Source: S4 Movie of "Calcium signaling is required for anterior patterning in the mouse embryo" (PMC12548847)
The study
The authors film live mouse embryos from E0.5 to E5.5 that carry a genetically encoded calcium reporter, to describe calcium activity at each stage, and they test what calcium signalling does at E5.5.

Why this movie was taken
It is the short, fast recording of the E1.5 stage in the stage series. A freshly dissected, untreated embryo from a GCaMP6f x mT/mG cross is filmed in culture medium at 37 °C on a confocal microscope. GCaMP6f (labelled EGFP-GCaMP6f, purple to pink, brighter when calcium is higher) is the calcium reporter; membrane-tdTomato (mem-tdTom, grey) marks cell membranes. Left panel: both channels together. Right panel: GCaMP6f alone, same view. One frame every 5 s for about 10 min; the printed clock runs from 0 to 595 s. Scale bar 25 µm.

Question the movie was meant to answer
At this stage, how is the calcium reporter signal distributed within the cells, and does it change, or not, over ten minutes?

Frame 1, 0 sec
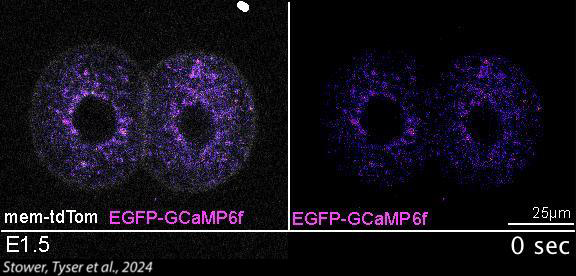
This is a two-cell mouse embryo: two large blastomeres, the products of the first cleavage, each faintly outlined by mem-tdTom and pressed together along a shared contact. Both are in interphase, since each has a large, rounded nucleus standing out as a dark area free of GCaMP6f signal. In work on other embryos, fertilisation sets off repeated calcium rises, fed by IP3-gated release from the endoplasmic reticulum, that stop around pronucleus formation; pumps then hold cytosolic calcium low, although calcium can rise again around mitosis. The recording asks whether these blastomeres still produce brief transients or waves, and where in the cell the reporter signal sits.

At this moment neither cell is flooded with calcium. GCaMP6f is dim and grainy through both cytoplasms, with brighter patches hugging the nuclei and a cluster in the outer cytoplasm of one blastomere. The perinuclear patches probably mark a region rich in endoplasmic reticulum and mitochondria, where local calcium could be higher, but uneven reporter or autofluorescence could look the same. The dark nuclei need not mean low nuclear calcium, because GCaMP6f lacks a nuclear-targeting signal and is commonly kept out of nuclei. Single bright specks are near the noise, so only persistence or coordinated change over time can distinguish calcium events.

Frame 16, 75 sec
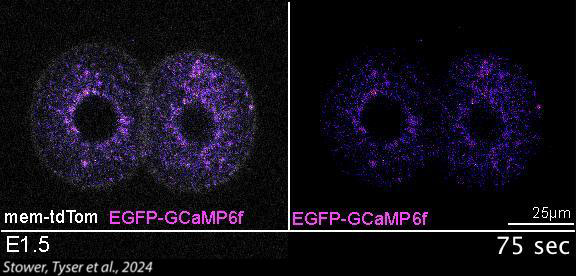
Both blastomeres hold cytosolic calcium at a steady, low level over these 75 seconds: GCaMP6f neither brightens across a cell nor sweeps through one as a wave. Fertilisation-type rises, known from other work to last tens of seconds or longer and to fill the egg, should have shown at this sampling rate; brief, local puffs could still slip between frames or hide in the noise. Presumably pumps in the endoplasmic reticulum and plasma membrane balance the leak of calcium into the cytosol.

The perinuclear patches and the outer cluster in one blastomere stay in nearly the same places, and so do many smaller spots scattered through both cytoplasms, under a sparkle of single specks that come and go without coordination. That persistence makes the patches and spots real cell structure, and weakens the idea that they mark local calcium release, since released calcium is normally buffered and cleared within seconds. Uneven reporter among crowded organelles, or autofluorescence, now seems likelier. Both nuclei remain intact and dark, so neither cell has entered mitosis.

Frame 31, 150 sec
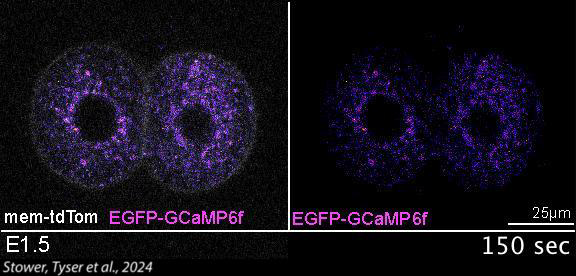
Neither blastomere produces a calcium rise in this interval. GCaMP6f stays dim, with no cell-wide brightening and no wave within a cell or across the contact, so calcium entry and removal remain balanced at rest. The patches beside the nuclei and the outer cluster flicker but keep their places, which still favours stable cytoplasmic structure over repeated release.

The sister cells also keep a steady difference: one carries denser signal through its cytoplasm, while in the other the signal is concentrated more around the nucleus. Since this persists without a pulse in either cell, it probably reflects organelle arrangement or reporter amount rather than a calcium response. The optical section may contribute, as it cuts the two nuclei at different widths. Both nuclei stay rounded and free of signal, consistent with continued interphase.

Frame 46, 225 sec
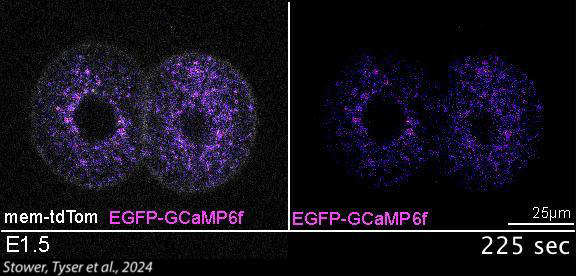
Both blastomeres remain near resting calcium: GCaMP6f shows no pulse, no travelling wave and no response passing from one sister to the other. The patches beside the nucleus of the sparser-signal cell vary in brightness but persist, so the flicker still gives no evidence of repeated local release.

The main change is gradual and sits in the denser-signal blastomere. Its reporter-free nuclear area has narrowed since the start, from about 12 µm across to about 10 µm, and its edge has softened, while its sister's nucleus stays about 16 µm wide and crisp. Over the same time that cell's cytoplasm has crept up by less than a tenth, and its outer cluster has begun to merge with the surrounding signal. The optical section is probably sliding toward the cap of the nucleus, picking up overlying cytoplasm, which would explain the narrowing, the softer edge and perhaps the small gain in signal together. Early nuclear envelope breakdown could also let reporter in, but a darker core remains and there is no abrupt calcium rise, so this is no evidence of mitosis. Continued filling of the nucleus would favour breakdown; a return of the clear edge would favour a focus shift.

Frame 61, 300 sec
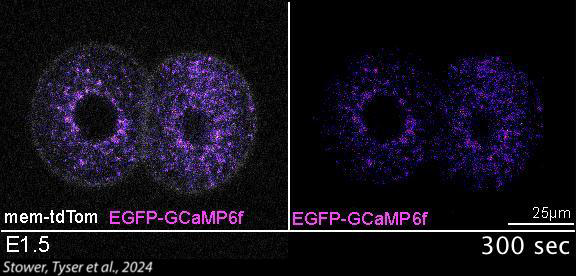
Both blastomeres remain at resting calcium, halfway through the recording: GCaMP6f flickers from frame to frame, but neither cell brightens as a whole and no wave starts in either or crosses the contact. This quiet has a limit as evidence, because fertilisation transients in mouse eggs are known to come roughly ten or more minutes apart, so five silent minutes cannot exclude rare pulses.

The denser-signal blastomere has not let reporter fill its nucleus. The reporter-poor area stays about the same size with a dark core, though its edge is still softer than its sister's. Once the envelope opens, a soluble reporter should mix through the nucleus within minutes, so this argues against breakdown and leaves an off-centre optical section as the likelier explanation. The sister's nucleus stays crisp, and the bright patches along its rim still hold their places, again fitting stable organelle-rich cytoplasm better than repeated calcium release.

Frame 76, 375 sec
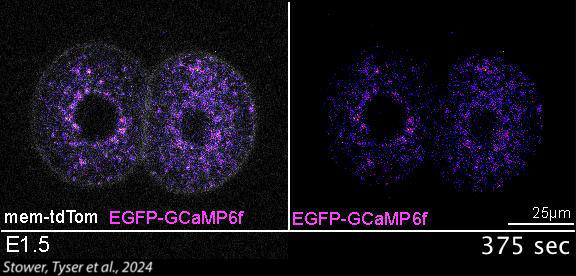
Both blastomeres stay near resting calcium: over these 75 seconds GCaMP6f neither pulses across a cell nor travels as a wave, and the sister cells keep their different signal densities. The denser-signal blastomere now stands about an eighth above its starting level, but it got there by slow creep while the section through its nucleus narrowed, so a change in which cytoplasm is being imaged explains it more easily than a calcium response.

In the sparser-signal blastomere, the patches on the side of the nucleus facing the sister persist, and so do a few small spots farther out in the cytoplasm. A calcium puff would normally fade within seconds, so spots that stay put for about a minute are more likely organelle clusters or autofluorescent bodies, though reporter brightness alone cannot identify them.

The denser-signal blastomere's nucleus still has a soft edge and a reporter-poor core, and it has not filled further in this interval. That weakens envelope breakdown and fits an intact interphase nucleus cut off-centre.

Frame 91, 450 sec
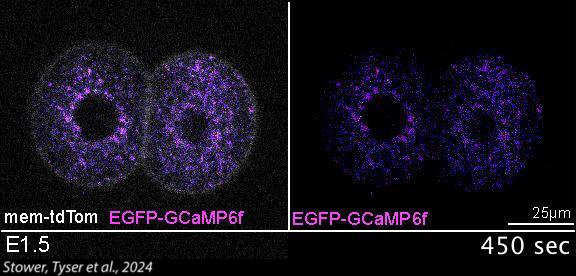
The two blastomeres begin to diverge. From about 400 seconds GCaMP6f climbs throughout the cytoplasm of the sparser-signal blastomere, reaching roughly a tenth above its earlier level by 450 seconds, while the denser-signal blastomere falls by about a twentieth. Both drifts are larger than the frame-to-frame flicker and have no front: neither cell shows a wave, and nothing sweeps across the contact.

The rise is the more interesting of the two. That cell's nucleus keeps the same width and its fixed patches keep their places, so a change of focus does not easily account for it; a slow gain in cytosolic calcium, with entry or leak outrunning the pumps, is one possibility. The sister's fall is harder to read, because her nuclear section has already shifted once.

The denser-signal blastomere also keeps a bright patch beside its nucleus, on the side away from the contact. Perinuclear enrichment is therefore shared, and is easier to see in the sister because her surrounding cytoplasm is sparser. Which organelles lie there is unknown; one study of two-cell mouse embryos saw mitochondria spread evenly through both blastomeres (PMC9515144).

Both nuclei keep reporter-poor interiors, so neither cell shows signs of entering mitosis.

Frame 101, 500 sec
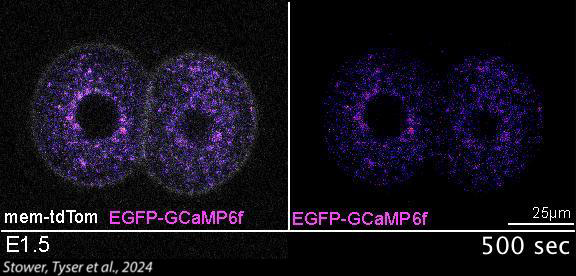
The sparser-signal blastomere is now in a sustained, cell-wide rise. In these 50 seconds GCaMP6f climbs by about a further sixth, putting the cell more than a quarter above its level at 375 seconds. The gain appears on all sides of the nucleus at about the same time, with no travelling front, and much of it fills the dim cytoplasm between the fixed patches, as expected if a diffuse cytosolic reporter is responding. Slow build-up of cytosolic calcium is the simplest reading, with leak or entry outpacing the pumps. A change in cytosolic pH or in autofluorescence could look similar. Focus is a poor explanation, since this nucleus keeps its width and the patches keep their pattern.

The denser-signal blastomere keeps falling, by about a tenth in this interval, and the two cells are equal at 500 seconds. Her decline may partly reflect a changing optical section, though a true fall in calcium is not excluded. Opposite trends in the two cells argue against a change in illumination or detection as the common cause, and against calcium simply spreading from one sister to the other.

Neither nucleus has filled with reporter, consistent with intact envelopes and continued interphase.

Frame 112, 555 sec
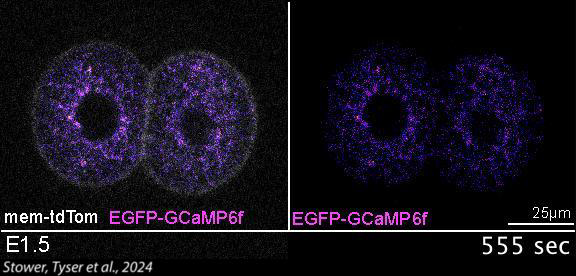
The rise in the initially sparser-signal blastomere peaks and turns over. GCaMP6f reaches about a third above its level at 375 seconds by 525 to 540 seconds, with the cytoplasm filled all round the nucleus, and then begins to drop, losing about a tenth by 555. The climb took more than two minutes, far slower than the upstroke of a fertilisation spike, and it stays within this one cell. Presumably calcium entry or leak outran removal for a while and removal has now caught up, although pH or autofluorescence could contribute.

Her sister moves the other way, settling by about 550 seconds at a level lower than she began, so for part of this interval the originally sparser cell is the brighter one. Their near match at 555 seconds is a crossing of two changing signals and says nothing about equal reporter content.

The rim patches and the isolated spot in the outer cytoplasm below the nucleus stay at their sites; their flicker is no larger than before and shows no separate local release. The softer-edged nucleus of the sister looks slightly wider and clearer, which fits a focus shift in that cell and an intact envelope. In the responding cell the nucleus keeps its width.

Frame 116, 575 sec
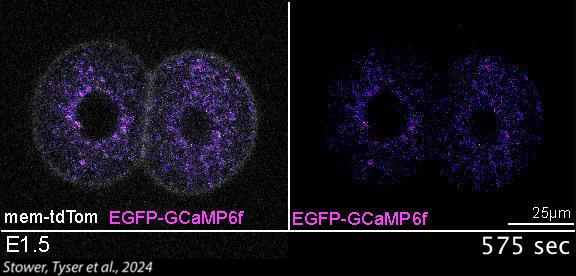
The initially sparser-signal blastomere loses signal quickly and across the whole cell. GCaMP6f falls by about a quarter in these 20 seconds, taking the cell below the level it held before its rise. All sides of the nucleus drop within about one frame of each other, so no clearing front is resolved. The diffuse cytoplasmic signal fades proportionally most, leaving the fixed patches standing out again. If this is calcium, pumps in the endoplasmic reticulum and plasma membrane are probably clearing it faster than it built up, as would happen if entry or release shut off while the pumps were still strongly engaged. A pH or autofluorescence change remains possible.

The cell does not seem to leave focus: its nucleus keeps its width, its spots keep their pattern and its mem-tdTom outline does not fade. The sister stays level through the same seconds, so illumination did not drop either. She therefore looks fuller again because the first cell dimmed. Both nuclei still exclude reporter, consistent with continued interphase.

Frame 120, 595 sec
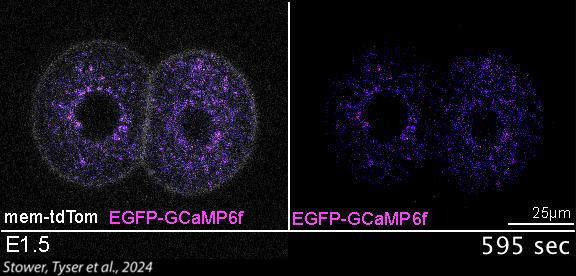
The fall in the initially sparser-signal blastomere slows and the cell ends dim, about a fifth below where it began the recording, with GCaMP6f now mostly in the fixed patches around the nucleus and a few outer spots. Ending below baseline could mean that pumps overshot the resting level; mouse eggs are known to settle at a lower baseline after their first fertilisation transient (PMC10754276), though that is only an analogy. The sister holds level, also below her own start. Bleaching or section shift could account for part of her loss.

Over ten minutes the reporter therefore keeps one arrangement, grainy in the cytoplasm, enriched in patches around both nuclei and excluded from their interiors, but not one level. One blastomere passed through a single slow rise and faster fall, from about 400 seconds to the end, without a wave, without repeating and without a matching rise in its sister. That is unlike a train of fertilisation oscillations, and neither nucleus shows mitotic entry. Slow cytosolic calcium change is the likeliest cause, but a single-wavelength reporter in one plane of one embryo cannot separate it from pH, autofluorescence or unseen movement of cytoplasm. Small puffs and rarer events remain untested.

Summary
This two-cell mouse embryo stays in interphase for ten minutes, but its two blastomeres do not both stay at a constant signal. For about 400 seconds both are nearly level: GCaMP6f is dim and grainy, with patches around the nuclei that flicker at fixed sites. The blastomere that starts with the sparser signal then brightens across its whole cytoplasm, slowly from about 400 seconds, to about a third above its level at 375 seconds by 525–540. It then drops within about 50 seconds to roughly a fifth below its starting level. No wave front is seen; the rise and fall reach all sides of the cell almost together, and the diffuse cytoplasm changes proportionally most. Its nucleus keeps its width, its patches keep their pattern, and its mem-tdTom outline does not fade, so focus or illumination explains this poorly. A slow imbalance between calcium entry or leak and the pumps that remove it is the likeliest cause, not a proven one. The sister creeps up by about an eighth until about 400 seconds, falls until about 550 and then holds level. Her nuclear section narrowed by 250 seconds and partly widened late, so an optical shift probably contributes to her drift. Neither nucleus filled with signal, which argues against nuclear envelope breakdown.

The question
The signal is grainy and cytoplasmic, enriched in patches around the nuclei and largely absent from their interiors, and this arrangement lasts throughout (frames at 0, 225, 375 and 595 seconds). Its level does change: one blastomere makes a single slow, cell-wide rise and fall between about 400 and 595 seconds, most easily seen by comparing it with its sister at 375, 500, 540 and 595 seconds. There are no repeated oscillations, waves or clear local puffs. The movie answers clearly for distribution and for the change in reporter signal in this plane. It answers only partly for calcium itself: pH, autofluorescence or movement of cytoplasm are not controlled, events shorter than 5 seconds could be missed, and one embryo cannot represent the stage. In the study's other E1.5 recording, no blastomere examined showed a comparable change within a five-minute run.

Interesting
1. One blastomere rises and falls alone while its sister declines. The signal change is fairly certain; calcium as its cause is likely but unproven. A ratio to a calcium-insensitive reference protein, a pH reporter, z-stacks over time and longer recordings of many embryos, with and without blocked calcium entry, would show whether it is real, common and fed from outside.

2. Bright patches and many small spots persist in both cells. They could mark organelle-rich cytoplasm or autofluorescent bodies. The persistence is fairly certain, the identity a guess; one study found mitochondria evenly spread at this stage (PMC9515144). Organelle dyes and reporter-negative embryos would separate these.

3. Both nuclei stay dark even while one cell's cytoplasm brightens. Reporter exclusion is likely, since GCaMP is normally kept out of healthy nuclei in other cells (PMC5904127), so nuclear calcium remains unknown. A nuclear-targeted GCaMP would test whether the change reaches the nucleus.

4. The mem-tdTom outline and the contact between the sisters grow clearer through the recording. The blastomeres may be settling or slightly reshaping their contact, but a small change of focal plane is likelier; confidence in a biological change is low. Z-stacks over time, measuring contact area, would decide.

